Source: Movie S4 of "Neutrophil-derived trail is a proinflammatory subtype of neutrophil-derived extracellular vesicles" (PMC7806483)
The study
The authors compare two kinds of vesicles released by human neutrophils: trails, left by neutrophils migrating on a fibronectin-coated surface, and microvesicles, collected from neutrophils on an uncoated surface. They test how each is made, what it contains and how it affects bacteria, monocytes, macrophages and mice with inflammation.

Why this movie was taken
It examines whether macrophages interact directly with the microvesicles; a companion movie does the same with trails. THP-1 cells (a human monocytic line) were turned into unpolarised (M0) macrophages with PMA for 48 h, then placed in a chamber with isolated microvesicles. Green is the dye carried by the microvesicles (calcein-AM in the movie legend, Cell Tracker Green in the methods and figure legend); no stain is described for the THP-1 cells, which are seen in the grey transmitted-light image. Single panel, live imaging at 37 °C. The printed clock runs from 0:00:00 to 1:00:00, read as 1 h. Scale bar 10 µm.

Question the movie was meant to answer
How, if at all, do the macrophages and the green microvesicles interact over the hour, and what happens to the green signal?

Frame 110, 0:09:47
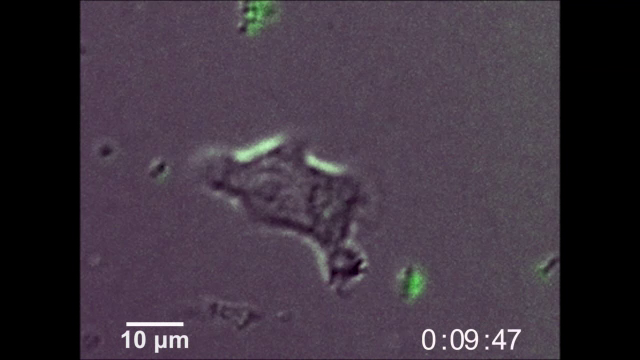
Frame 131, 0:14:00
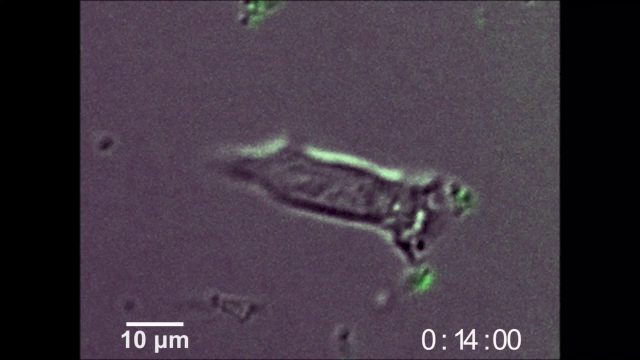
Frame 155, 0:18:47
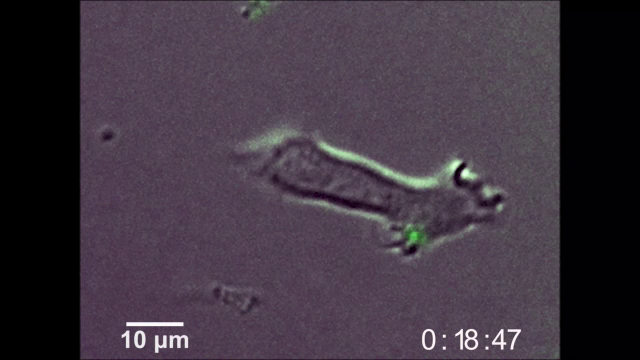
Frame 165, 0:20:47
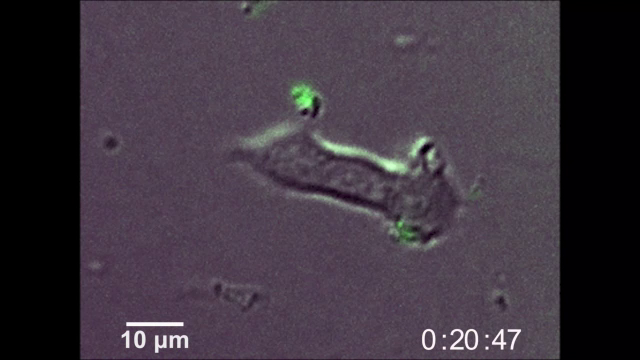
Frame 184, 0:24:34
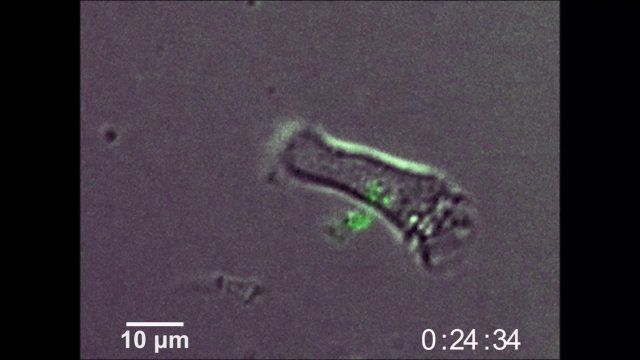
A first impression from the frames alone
A withdrawing macrophage front drags an anchored microvesicle aggregate inward. Seen: the aggregate stays almost still for about 14 minutes. After contact it moves with the withdrawing front corner, about 7 µm relative to fixed debris, and ends inside the cell outline flanked by short finger-like projections. Inference: capture looks like grip and haul, with receptors coupled to retracting actin and myosin, more than a cup closing around a passive particle. The macrophage may therefore pick up deposits that are stuck to a surface, which matters for comparison with trails. One event only, and a closed cup is not resolved.

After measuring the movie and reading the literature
Macrophage draws in a surface-stuck vesicle clump
In one macrophage, a clump of neutrophil vesicles that had sat still on the glass for about 13 minutes was touched by the cell, then moved about 7 µm with a retracting corner and ended inside the cell outline, while the rest of the cell front kept advancing.

A clump of green microvesicles sits on the glass below one macrophage. Measured against fixed debris, which removes a slow stage drift, it is almost motionless for about 13 minutes (SD 0.2 µm). A thin projection of the cell reaches it at 13.0 min; it is nudged about 1 µm outward, shifts about 3 µm, mostly sideways, and from 16 min moves inward, 6.4 µm in 2.8 min. From 14.0 to 18.8 min the net movement is 7.06 µm, just what the first reader estimated. It then lies inside the cell outline between short projections and later appears as puncta near the cell body. The green sum stays level, so it is one object. That much is seen.

The wording 'withdrawing front' is too wide. The tip advances 5.7 µm and the centroid 3.4 µm over the same interval. Only the lower corner holding the clump goes back, and this rests on pictures and a kymograph, not on an independent edge measurement.

The trail movie gives a second uptake event, so stillness, contact and inward movement occur in 2 of 2. But it speaks against retraction as the general way: there the edge advances onto the clump, the clump goes in 3.8 µm in about 84 s while the edge is about level, and the edge pulls back about 3 µm only later. That movie also lacks a good fixed reference. Movement with a retracting edge is thus 1 of 2, and lamella-led engulfment remains open for both.

'Anchored' is relative. Of two settled aggregates tracked late in the main movie, one slipped 2-3 µm in one jump with nothing touching it. It was a smaller jump and not into a cell. Two loose clumps touched or passed the macrophage and neither was kept; their height is unknown.

Untested: receptors, actin flow, myosin II, force, and whether the cup closed. The speed suits retrograde flow or edge retraction, which is inference from frames about 30 s apart.

The paper shows this event in Figure 4A as plate-attached EVs that are then phagocytosed, without describing how they move. Removal of surface-bound targets and drawing-in of debris are known, as is pulling of vesicles in zebrafish. The nearest study proposed peeling by pulling but recorded none; one event here is a possible case. Many cells with an actin reporter, with and without myosin II inhibition, would decide it.

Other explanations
(1) Lamella-led engulfment: the lamella passes over or under the aggregate, breaks its bonds, then a cup or sinking-type uptake carries it in. In S4 a faint lamella lies beside and beyond it at frames 137-144; S3 favours this reading. Contribution about 45-50%; may act before a pull. (2) Loosening unaided or in flow: 1 of 2 settled aggregates tracked late in S4 slipped 2-3 µm at 52:39-53:03 with no cell touching it (y 291 to 304-308 px; fixed spot within 2 px), the other stayed. This partly meets the first reader's refuting condition (detaching without contact), but it was one smaller jump and not toward a cell. About 8% as full explanation. (3) Stage drift or focus: rejected for S4, motion is measured against debris. (4) Exchange with another floating aggregate: continuous track and steady green sum speak against it; about 3%. (5) Aggregate above or below the cell, not inside: not excluded at frame 155; later puncta moving with the cell body favour uptake or firm binding.

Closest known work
Nearest opened: PMC3791455: macrophages take up surface-bound E. coli; filopodia hold, a lamellipodium goes underneath and breaks the bonds, then a cup forms. Same: removal of a surface-bound target after edge contact. Differs: filopodia alone never displaced bacteria, and peeling by pulling with the lamellipodium is named as possible but 'we could not record such cases'. Left as new: one event in which a surface-held vesicle clump moves about 7 µm with a retracting corner. PMC7262594 (opened): Drosophila macrophages use lamellipodial envelopment or filopodia that draw debris in; same principle, other target and setting. PMC12491826 (opened): zebrafish macrophages engulf and pull airineme vesicles while migrating; other function. PMC5299216 (not opened; abstract): bead carried back on a fibroblast lamellipodium. PMC7948798 (not opened; abstract): CR3 sinking versus cup uptake. PMC9094433 (not opened; abstract): alveolar macrophages take up microvesicles.

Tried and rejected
Drift as cause (fixed debris and second spot agree). Loss of identity. 'Withdrawing front' as whole-front retraction: rejected, tip and centroid advance. Automatic bottom edge as proof of coupling: rejected as circular. S3 as a clean repeat of the drag: rejected on rechecking, the aggregate enters before the edge retreats; my first report gave about 7 µm for S3, the track gives 8.0 µm by frame 175. Debris-plus-aggregate control: unreliable scores (0.43-0.88), not used. Upper early aggregate: cut by the image border, not used as control. First kymograph scripts failed; the working one is a check. S1 and S2 opened, S2 viewed.

